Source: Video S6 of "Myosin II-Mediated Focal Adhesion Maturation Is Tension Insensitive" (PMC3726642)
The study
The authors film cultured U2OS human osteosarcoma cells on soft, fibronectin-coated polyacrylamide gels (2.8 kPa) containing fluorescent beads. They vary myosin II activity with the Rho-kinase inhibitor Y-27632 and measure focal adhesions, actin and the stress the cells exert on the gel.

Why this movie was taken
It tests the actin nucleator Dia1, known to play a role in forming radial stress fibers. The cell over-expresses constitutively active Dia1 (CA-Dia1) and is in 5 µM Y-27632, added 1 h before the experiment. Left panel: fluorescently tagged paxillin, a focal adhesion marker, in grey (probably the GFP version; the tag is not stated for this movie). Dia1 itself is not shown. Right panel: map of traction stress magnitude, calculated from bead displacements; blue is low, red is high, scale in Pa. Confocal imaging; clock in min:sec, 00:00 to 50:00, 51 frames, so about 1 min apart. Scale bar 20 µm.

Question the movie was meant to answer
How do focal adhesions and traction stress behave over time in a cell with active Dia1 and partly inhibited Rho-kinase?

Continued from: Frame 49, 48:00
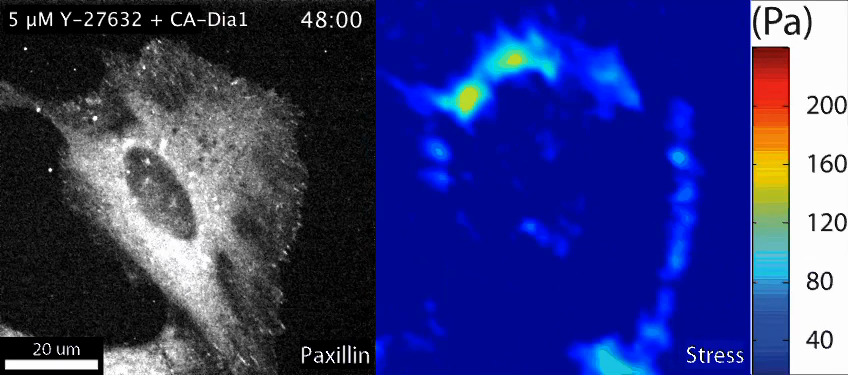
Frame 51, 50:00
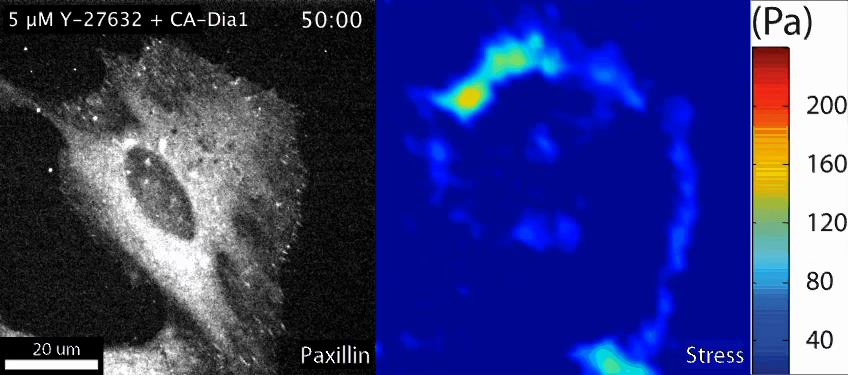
The cell ends the movie pulling hardest at the base of the side process, where stress edges up to about 155-160 Pa at 49:00 and stays close to that. The neighbouring main margin focus eases from roughly 140 to 120-130 Pa, so its peak at 48:00 was brief, while the tail partly recovers to about 105-115 Pa. A mid-flank focus flares to about 100 Pa at 49:00, then is lost as the flank settles into a more continuous but weak band of 40-65 Pa. Few specks remain outside the cell, so the flank's slackening since 47:00 looks credible.

The patch beneath the lower nucleus grows in place over both minutes, which makes hidden adhesions more plausible without showing them.

The strongest pull still lies on the paxillin cluster that enlarged at the process base, while most other adhesions remain small and largely in place. The cell therefore seems to raise traction in two ways: by reinforcing adhesions at one site, and by varying the load on adhesions elsewhere, probably through residual myosin and changing actin connections. Whether active Dia1 caused either cannot be judged without a matched control or actin image.

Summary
A U2OS cell pulls on its gel as myosin II tensions actin anchored at paxillin-containing adhesions. Rho-kinase inhibition should weaken that pull, while active Dia1 promotes actin assembly. At 00:00 the cell is spread on many small adhesions, with stress mostly below 100 Pa and concentrated at its edges. Over 50 minutes its outline barely changes, yet mapped load roughly doubles. The clearest reinforcement is at the base of the side process: from 16:00 to 20:00 separate short adhesions merge into a brighter paxillin cluster several micrometres across, and combined load there and on the neighbouring margin steps up by about 40% between 17:00 and 20:00. Cluster and higher load both persist, and stress at the base rises from roughly 70 Pa at the start to 155–160 Pa at 49:00–50:00. Elsewhere load fluctuates over adhesions that look unchanged: flank stress falls by 05:00, recovers by 09:00, fades by 18:00 and varies repeatedly afterwards. Some flank swings, such as those at 18:00–20:00 and 40:00, may partly be bead-alignment errors; joint increases at several edges at 25:00 and 28:00–29:00 fit real tension better. Residual myosin probably drives both behaviours, but neither myosin nor actin is shown.

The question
Partly answered. With active Dia1 and partly inhibited Rho-kinase, this cell keeps mostly small, peripheral adhesions and continuous traction for 50 minutes, enlarges one adhesion cluster where traction becomes strongest, and raises its overall pull. Stress remains uneven: compare the flank at 00:00, 18:00, 25:00 and 42:00. In the same paper's movies, one cell in 5 µM Y-27632 without CA-Dia1 peaks at about 80–140 Pa with no sustained rise over 25 minutes, and an untreated cell exceeds 230 Pa. These are single, differently shaped cells, so they cannot show that Dia1 caused the difference or restored force. Actin is not imaged here, there is no pre-drug baseline, the cell is cropped, and a neighbouring cell overlaps its tail and may contribute to the traction there. Paxillin images become noisier, probably through bleaching, so small late losses could be missed.

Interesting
1. Paxillin gathers where force later stays highest. Growing tension could recruit adhesion proteins, or a stronger adhesion could transmit more pull; Dia1-built actin bundles converging there could do both. I am confident that they coincide at 16:00–20:00, not which leads. Imaging actin, myosin and a vinculin or talin tension sensor every few seconds, with and without CA-Dia1, could order them.

2. Flank load changes without visible adhesion change. Stress falls and returns while paxillin spots persist, perhaps because actin–integrin coupling or local myosin activity varies. I am moderately confident in the slower changes, less in one-minute swings, when the patch below the process often moves oppositely. Fixed reference beads and cell-free gel would separate contraction from alignment error.

3. Weak stress recurs near the lower end of the nucleus from 22:00 and is continuous from 45:00 to 50:00. Random noise would not favour one place, but a local tracking fault could. In other U2OS work, thin stress fibers ending in adhesions form preferentially beneath the nucleus and exert weak traction (PMC7877910). My confidence that such fibers act here is low. TIRF imaging of paxillin and actin would test it.

